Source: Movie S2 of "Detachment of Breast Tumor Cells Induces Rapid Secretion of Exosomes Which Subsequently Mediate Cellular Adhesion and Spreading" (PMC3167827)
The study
The authors use human breast carcinoma cell lines to study how exosomes (small vesicles of 30–100 nm) are secreted and taken up, and what part they play in cell adhesion.

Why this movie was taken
It is the live-imaging test of exosome secretion when cells are treated with EDTA (2 mM), which the authors use to detach cells. The cells are BT-CD63, a BT-549 line stably expressing GFP-tagged CD63 (green), a membrane protein mainly found on multivesicular bodies/late endosomes and exosomes. They were grown on glass-bottom dishes for 24 hours and washed in PBS. A companion movie shows control cells expressing GFP. Single panel, laser scanning confocal, 60X oil objective. The red line, labelled 1, marks the original border of one cell. The methods give one image every 5 s, and the caption says imaging lasted up to 10 minutes; no clock or scale bar is printed, and the exact frame of EDTA addition is not given.

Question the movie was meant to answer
What happens to the cells and to the GFP-CD63 signal, inside and outside the cell borders, after EDTA is added, and how soon?

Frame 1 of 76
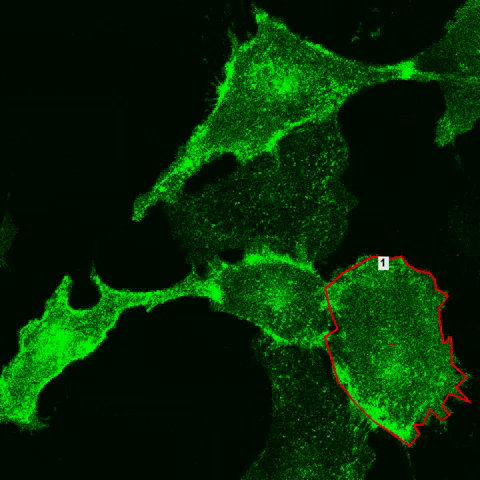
These are BT-549 breast carcinoma cells, still firmly spread on glass. Integrins at the cell base grip matrix proteins, and actomyosin pulls against that grip. The elongated bodies, thin tethers and spiky margins, including those of outlined cell 1, show cells held out under tension. Integrins need Mg2+ and Ca2+ to bind, and cadherin contacts need Ca2+, so EDTA, which chelates both, should weaken attachment.

CD63-GFP marks the endosome–exosome route. CD63 is a tetraspanin that cycles between plasma membrane and late endosomes, where inward budding makes the vesicles that are released as exosomes when a multivesicular body fuses with the surface. Here the reporter lies along cell margins and contacts, in a brighter central zone that is probably perinuclear endosomes and Golgi, and in fine puncta. The marginal signal probably combines surface CD63 with folded or thicker membrane. No clear dark nuclei appear, suggesting a focal plane near the cell base.

Expression varies: the dim, speckled areas between brighter cells are probably low-expressing neighbours, so their puncta cannot be counted as secreted. Most open glass is dark, but faint patches, a few isolated dots and a fringe of fine spikes already surround the upper cell, so CD63 outside a cell body is not by itself a sign of a response. Single exosomes are too small to resolve; a bright one could still show as a diffraction-limited dot, as in other breast carcinoma cells under TIRF (PMC6080937), but a dim one may be missed here. The test is whether cells retract and whether new signal appears beyond their original borders.

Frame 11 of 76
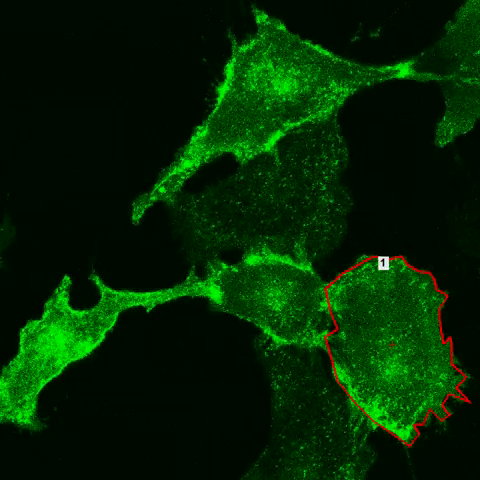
The cells are still holding their grip. Over roughly 50 s (at one image per 5 s), cell 1 keeps filling its original outline, including the spiky margin, and the long tethers between neighbours stay taut, so actomyosin tension is still balanced by adhesion. Either EDTA has not yet reached the cells, or chelation has not yet released enough integrin and cadherin bonds. Clustered integrins share load, so detachment can lag behind the loss of divalent cations.

CD63 also keeps its distribution, with the margins, contacts and the central, probably endosomal, pool all persisting. Puncta stand out somewhat more against a smoother cytoplasm, but faint, thin material near the upper cell dims at the same time, so a small focus shift or lower noise explains this better than endosomes moving to the surface. No new CD63 signal appears on the open glass, so this interval shows no detectable release and serves as a baseline for later retraction.

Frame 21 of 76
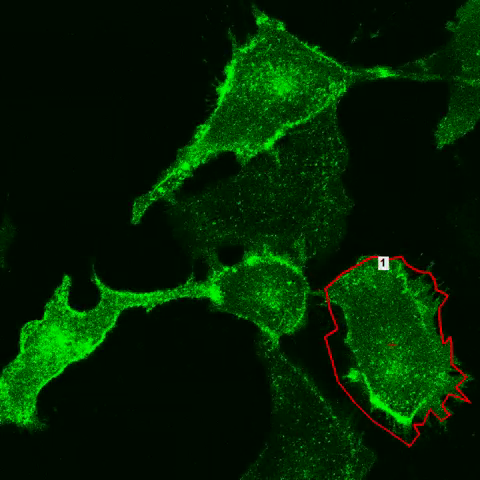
Adhesion is now failing, and actomyosin tension is pulling the cells inward. The contact between cell 1 and its left neighbour goes first: it starts to open around frame 14 and is mostly parted about 10 s later, leaving one thin tether. The neighbour's freed edge recoils into a smooth curve, and the dim cell below also draws back. This abrupt start fits loss of Ca2+-dependent cadherin bonds, though integrin release at the same edge could contribute.

Cell 1 then retracts more slowly, and its opposite margin follows, leaving fine fibres that reach the old border. These are probably retraction fibres, membrane strands still anchored by surviving integrins. The upper cell's tether thins as that corner pulls in, while the far-left cell barely moves, so grip varies between cells.

CD63 brightens along cell 1's lower edge, most likely because surface membrane is bunching there. CD63 outside the new margins is mainly on these attached fibres; no separate cloud of released vesicles is evident.

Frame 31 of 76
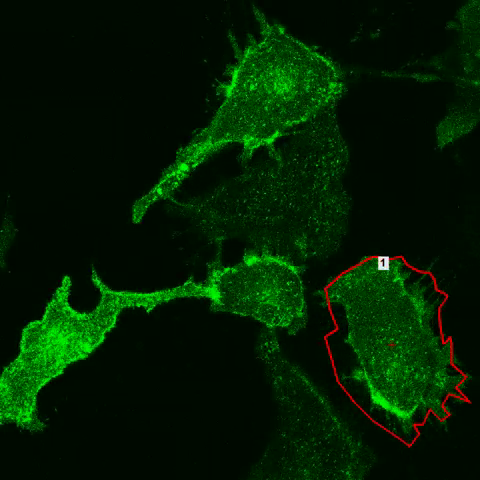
Contraction is now spreading from cell 1 to its neighbours, while cell 1 slows, losing about 8% of its area in 50 s after about 17% in the 50 s before. The upper cell draws in its top and side margins, leaving short CD63-bearing spikes, probably retraction fibres still held by remaining integrins. The bright thickening on its tether, which had been drawn toward the upper cell, disperses within about 10–15 s. The stretch beside the upper cell then nearly vanishes, while the stretch beside the right-hand cell stays in place, so the strand has probably thinned or lifted out of focus at the upper cell's end rather than recoiled into its neighbour.

The middle cell loses its last visible link to cell 1 and pulls its lower corner up from the dim cell below, leaving a faint speckled stalk. The dim cell beneath the upper cell begins to withdraw its left margin. The far-left cell and its tether hold, so adhesion is still failing unevenly.

CD63 signal also starts to fall in cells that are not moving, most clearly the right-hand cell, so a shift of focus or slight lifting of the cells contributes to the dimming. No matching signal accumulates on nearby glass, and exosome release remains undemonstrated.

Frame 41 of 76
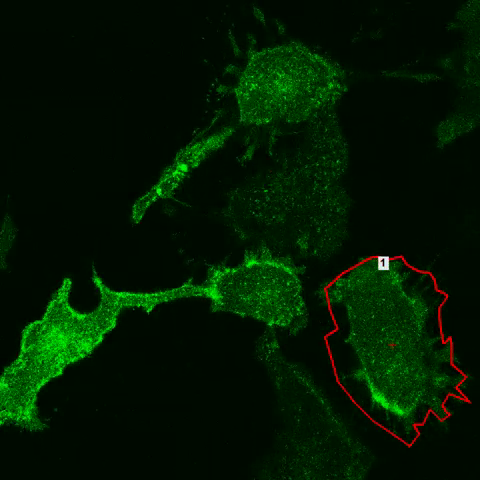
The upper cell is now rounding up. Its body contracts away from its long tail over about 50 s, while the tail and its bright CD63 puncta stay in place, so the tail is still gripping the glass. The broad junction between them narrows steadily, and a dark gap opens only in the last 10 s or so. The tail may have been severed, but more likely the rounding body has lifted a thin bridge out of the confocal slice. Lifting may also dim its CD63 rim, but signal falls at the same time in cells that have not rounded, strongly in the right-hand cell and by about a tenth in the far-left one, so a general focus change or bleaching probably contributes too.

The top margin draws in, leaving stranded spikes, probably retraction fibres, and a row of fine CD63 dots beside the old left edge. These dots sit where the cell's fine marginal spikes stood from the start, so they are most simply the anchored remains of those spikes, though exosomes stuck among them cannot be excluded. The dim cell beneath withdraws its left side, leaving a faint arc of CD63 dots along its former margin and a thin thread attached to the tail.

Cell 1 loses about another 10% of its area, mainly as its right flank draws in and leaves flat, faint lobes reaching the old border. The middle and far-left cells barely move, so detachment remains uneven.

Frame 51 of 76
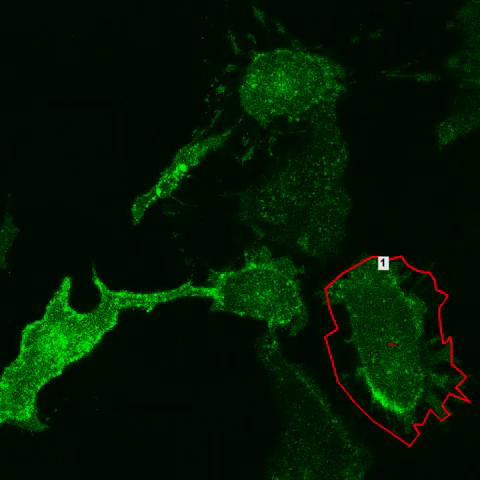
The upper cell keeps rounding up, leaving parts of its old attachments on the glass. Over about 50 s its lower margin pulls up from a broad, straight edge into a curve, and the gap to the immobile tail widens. The spikes below and to the left lose visible continuity with the body and become isolated, partly beaded CD63-bearing strips and dots. Because they hold their positions, they are probably anchored retraction fibres that are breaking up or whose links have lifted out of the slice. Freely released vesicles should diffuse away between images, although exosomes stuck to the glass remain possible.

The dim cell beneath withdraws its left edge further, and the dots along its former margin stay put. The middle cell's bright upper rim fades and shifts inward, exposing broad, faint lobes whose outer borders do not advance. They are therefore probably flat, adherent membrane left behind as the body pulls in, not outgrowth or blebs. Its tether thins but holds. Cell 1 continues to narrow slowly, losing about 6% of its area, again mostly from its right flank, where fan-shaped lobes stay fixed at the old border. The far-left cell is nearly unchanged in shape, so local adhesion strength or contractility, not EDTA exposure alone, seems to set the pace.

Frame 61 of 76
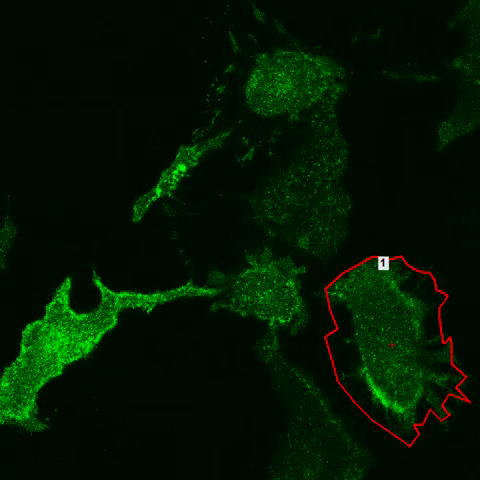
The middle cell now follows the upper cell into rounding: its body contracts away from the tether shared with the far-left cell and loses over a fifth of its area in about 50 s. The junction loses its thick, bright CD63 base over about 25 s, then tapers to a tip, and by the end the body has drawn clear. The tether barely recoils, so it is probably still gripping the glass, or a thin link survives above the slice.

The middle cell's outer lobes largely hold position while the body shrinks inside them, as expected of flat, adherent membrane being left behind. Its fading rim probably reflects the edge lifting out of focus.

The upper cell retracts a little further, the dim cell beneath it keeps withdrawing its left edge, and the tail narrows around its persistent puncta. Cell 1 creeps inward at its left edge, still trailing fibres, and one short stub there loses its visible link with the body. CD63 outside the cell bodies remains mostly on these stationary remnants, with no spreading signal that would indicate exosome release.

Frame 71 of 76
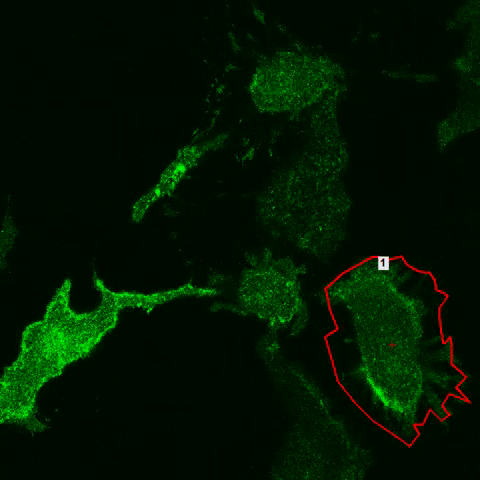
Retraction has entered a slow phase. The most contracted cells keep rounding by small steps, and only minor attachments still part. The middle cell draws its left side further from the tether over about 50 s and becomes more compact. A flat patch beyond its upper left side loses its faint link with the body and stays behind as an island, and a thin strand to its lower left stands out beyond the shrinking body, while the remaining lobes hold their place. This supports adherent membrane being left behind. The tether tip does not recoil, so the far-left cell's own grip probably holds it.

The upper cell and the dim cell beneath it pull in their left margins slightly. Cell 1 narrows by only about 5%, and the short fibre stub beside its left edge stays where it was left. Residual integrin anchors probably now resist most of the remaining actomyosin tension.

CD63 still marks the tail, spikes and dots at their old positions. Some remnants dim slightly, but the open glass gains no signal, so membrane left by retraction still explains the outside CD63 better than a burst of exosomes, although sparse or rapidly diffusing vesicles could go undetected.

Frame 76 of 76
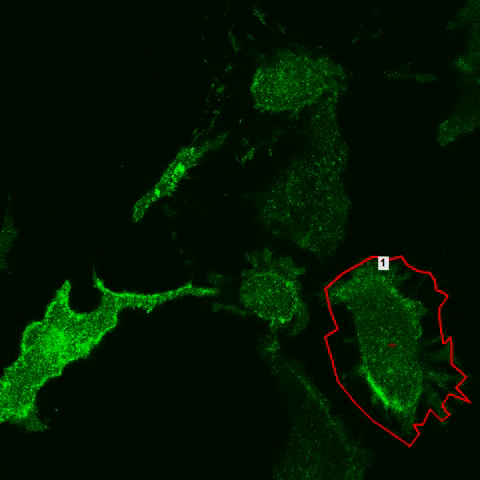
The cells are still contracting, but very slowly, with remaining adhesions probably balancing most of the actomyosin pull. Over these 25 s the rounded cells creep inward: the upper cell's outline shrinks by roughly 7%, and the middle cell's by about 4% as its upper margin becomes a smoother, rounder edge, now more distinct from the outer lobes, which stay put. This again fits a body rounding up above adherent membrane. Cell 1 changes by only about 2%, keeping its fibres and its CD63-rich lower edge, and the far-left cell remains spread.

The movie ends about 6 min after it began, at one image per 5 s, with no cell seen leaving the glass. Retraction was visible within about 70 s of the start, but its delay after EDTA is unknown. CD63 outside the cell bodies still sits on the stationary tail, spikes and dots, without spreading. Membrane left by retraction explains most of it; exosomes stuck among these remnants cannot be excluded without a way to tell them from membrane fragments.

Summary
Adherent BT-549 cells stay spread because integrins on the glass and contacts with neighbours resist actomyosin pull. EDTA chelates the Ca2+ and Mg2+ these bonds need, so the likely result is retraction under the cells' own tension; in HeLa cells, EDTA-induced rounding depends on ROCK (PMC10165398). At one image per 5 s, cell shape holds for about the first minute. The contact between cell 1 and the middle cell opens at about 65 s and is mostly parted by 75 s; by 100 s cell 1 has lost about 17% of its area, and it goes on narrowing more slowly to the end, trailing probable retraction fibres and flat lobes. The upper cell contracts next, visibly separating from its tail by about 200 s, and the middle cell draws away from its tether by about 300 s. Movement then slows but does not quite stop by the end, near 375 s. The far-left cell stays spread and no cell leaves the glass. CD63 bunches along cell 1's lower edge, fades from most cell bodies, fastest between about 125 and 200 s, and persists on the stationary tail, spikes and dots outside the retracting bodies.

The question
The movie answers this partly. Cells retract and round unevenly, clearly so by frame 21 and further in frames 41 and 61. CD63 appears outside the new cell margins on fibres by frame 21, and as isolated strips and dots by frames 41–76. Most of it lies where cells had been attached and does not spread, and the dots beside the upper cell match fine spikes present from frame 1, so residual membrane explains it best. Exosomes stuck there, or too dim or fast to image, cannot be excluded, so secretion is not demonstrated. Retraction starts about 65 s into the movie, but the delay after EDTA is unknown. In the companion movie, GFP cells given EDTA also retract, and GFP stays almost entirely in the bodies. GFP there fills the cell rather than marking membrane, so it is a poor test of whether membrane remnants or exosomes carry the outside CD63. Without an untreated CD63 movie, EDTA's role also rests on outside knowledge. In other breast carcinoma cells a rise in intracellular Ca2+ stimulates CD63 exosome release (PMC6080937), so chelating external Ca2+ is not an obvious trigger.

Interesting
First, the upper cell's abandoned tail keeps bright CD63 puncta (frames 41–76). They could be stranded endosomes, folded membrane or captured vesicles. I am confident that they persist, but not of their identity; tetraspanins are often enriched on retraction fibres (PMC12203959). Correlative electron microscopy, with a plasma-membrane dye and an endosome marker, would separate these.

Second, neighbours in the same bath respond very differently: the far-left cell barely moves. Adhesion strength, contractility or local matrix may set the pace. The difference is clear; its cause is a guess. Imaging paxillin and myosin before EDTA, with and without blebbistatin, and restoring Ca2+ or Mg2+ separately, would test it.

Third, CD63 signal falls in every cell, but unequally: by a half or more in cell 1, the upper and the middle cells, by about a quarter in the unmoving far-left cell, and by about two-thirds in the right-hand cell, which keeps its shape. Uniform bleaching would not do this, nor is rounding required. A focus shift or lifting out of the confocal slice is most probable, with some bleaching; CD63 loss is possible but unproven. Whole-cell z-stacks would measure total CD63, and pH-sensitive CD63-pHluorin would report fusion directly.

